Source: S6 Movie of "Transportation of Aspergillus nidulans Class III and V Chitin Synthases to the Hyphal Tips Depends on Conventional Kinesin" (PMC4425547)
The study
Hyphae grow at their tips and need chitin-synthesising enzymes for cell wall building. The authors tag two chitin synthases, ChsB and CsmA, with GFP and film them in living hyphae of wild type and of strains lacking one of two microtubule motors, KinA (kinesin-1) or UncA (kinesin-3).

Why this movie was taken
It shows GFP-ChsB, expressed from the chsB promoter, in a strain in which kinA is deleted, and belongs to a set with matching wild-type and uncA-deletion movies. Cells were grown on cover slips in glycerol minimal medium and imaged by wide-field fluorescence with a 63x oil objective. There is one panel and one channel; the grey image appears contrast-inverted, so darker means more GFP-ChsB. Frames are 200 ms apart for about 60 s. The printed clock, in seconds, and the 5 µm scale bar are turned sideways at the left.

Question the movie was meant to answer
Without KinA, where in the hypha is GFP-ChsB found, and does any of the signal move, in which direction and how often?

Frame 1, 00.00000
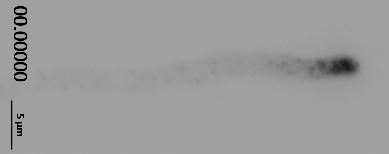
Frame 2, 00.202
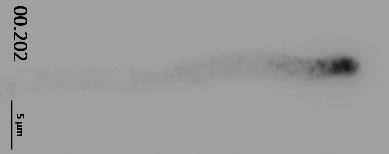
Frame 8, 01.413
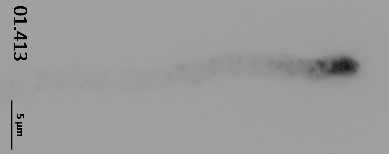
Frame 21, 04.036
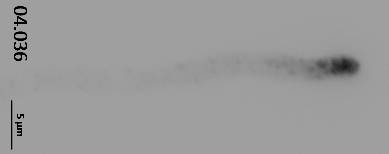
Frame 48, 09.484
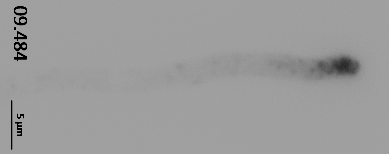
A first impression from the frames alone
No traceable long-range GFP-ChsB run in either direction for a minute, although the apical store persists. Seen: recognisable puncta hold their places or wander by less than about 1 µm over tens of seconds, and no directed run could be followed. The earlier full-frame analysis found no convincing run here but several in the wild-type movie. What is striking is that tipward and rearward runs are missing together. Established: KinA carries cargo toward the tip, while dynein drives most rearward transport. Inference: losing kinesin-1 could stop both directions if dynein must first be carried to microtubule plus ends by kinesin-1, a dependence known in filamentous fungi, or if little ChsB is being recycled. This would make the missing rearward runs an indirect effect.

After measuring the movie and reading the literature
Without kinesin-1, chitin-synthase runs fade both ways
In one fungal thread lacking the motor kinesin-1, no clear fast run of a wall-building enzyme was detected toward or away from the tip, against 12 in one normal thread; the paper already counted this two-way loss as a drop to about one third and already offered the loss of dynein delivery as a possible reason.

What could not be tested comes first: there is one GFP-ChsB kinA-deletion hypha, and no marker for dynein, endosomes or microtubules. The cause of the missing rearward runs is therefore inference.

Growing hyphae deliver the chitin synthase ChsB to the tip on microtubules and take some back. The first reader saw no run either way for a minute in a hypha lacking kinesin-1 (KinA), despite a large store near the tip. That holds as "none detected". A search for tracks at 1.0-2.3 µm/s, judged against 20 frame-shuffled controls, found 0 in this movie and 12 in one wild-type GFP-ChsB movie. Smaller control sets had let 5-6 marginal hits through, but stacked along their tracks they show no compact spot, unlike wild-type ones. Bright puncta mostly keep their places early; later shifts of up to about 1.5 µm appear as they bleach.

The negative is uneven. Artificial runs of 2 grey levels were recovered 54 of 54 times at 18-24 µm, but 18 of 27 at 11 µm, and at 1.5 grey levels only 1 of 27 there. Wild-type runs, scaled to this dim movie, would be about 1-3 grey levels, and codec loss is not modelled. So dim runs near the tip could be missed. The other kinA-deletion movie, with CsmA and slower frames, has 3 weak hits.

The source paper already makes the point with more hyphae. Tipward events fall from 6.1 to 2.1 per minute and rearward ones from 7.5 to 2.3, with movement hardly seen in the first 15 µm. The spread exceeds the mean, so a hypha with almost none is expected. The loss is partial: 38 tipward and 47 rearward movements were still measured, at 1.5-1.6 µm/s, and the published kymograph shows distal runs both ways. The symmetry is in the abstract.

The proposed cause is also in its Discussion: KinA brings dynein to microtubule plus ends, so the defect may be a direct or indirect effect of misplaced dynein. Later work makes this plausible. kinA loss lowers plus-end dynein, and ChsB stalls near the tip when dynein fails. One result weakens the argument from symmetry: losing the other motor, UncA, also lowers both directions. Dynein shortage, reduced supply for recycling, and coupling between motors stay unseparated.

Verdict: an ordinary example of a result already counted and discussed in the source paper.

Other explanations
1. Reduced sensitivity from display scaling, codec and bleaching as the main cause (about 20%). For: at 11 µm from the tip only 1/27 injected runs of 1.5 grey levels were found; many frozen pixels. Against: at 18-24 µm, 54/54 runs of 2 grey levels were found, and the paper finds the same fall by counting. It certainly contributes near the tip.
2. Fewer rearward runs because less ChsB reaches the apex to be recycled (about 30% as main cause of the rearward part). For: ChsB recycling is established. Against: a large subapical store persists. Not separable from the dynein route here; endocytosis was not imaged.
3. Two-way coupling of motors on one carrier, so that loss of any one motor lowers both directions (about 15%). For: uncA deletion also lowers both directions. Not tested.
4. Sickness or microtubule loss in this hypha (about 5-10%). No microtubule marker. Against: remaining runs in the strain keep speeds of 1.5-1.6 µm/s.

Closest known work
Nearest: PMC4425547 (the source, opened): same observation over more hyphae and same dynein explanation; it reports a reduction, not absence. PMC5880334 (opened in passages): ChsB recycling needs dynein-driven rearward transport; dynein heavy-chain mutant tips hold a ChsB aggregate (nudA5: 94% of 68 tips, 0 of 74 wild type); it perturbs dynein, and no KinA test was found in the passages read. PMC9802684 (opened in passages): kinA loss lowers plus-end dynein near the tip; cargoes there are early endosomes and RAB11 vesicles. PMC10163080 (opened in passages): summarises ChsB delivery by kinesin-1 and recycling. PMC4148197: abstract only. PMC5385943: not available to open. Nothing is left as new in the observation; only the size of the dynein share of the rearward loss is open.

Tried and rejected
First kymographs were spoiled by codec brightness bands and were redone with local background removal. Marginal S6 hits from small null sets were stacked and then tested against 20 nulls, where none survived; the hit at frame 62, 21 µm behind the tip, looked the least bad. The S5 comparison was dropped for its inflated null. The same injection test in S4 recovered only 8/42 at 8 grey levels and 24/42 at 10 (hits near existing tracks were not counted), so the wild-type count is also an underestimate. Two searches did not return the original kinesin-1/dynein and Ustilago papers. Not possible here: more hyphae, matched bleaching, a dynein or endosome marker.

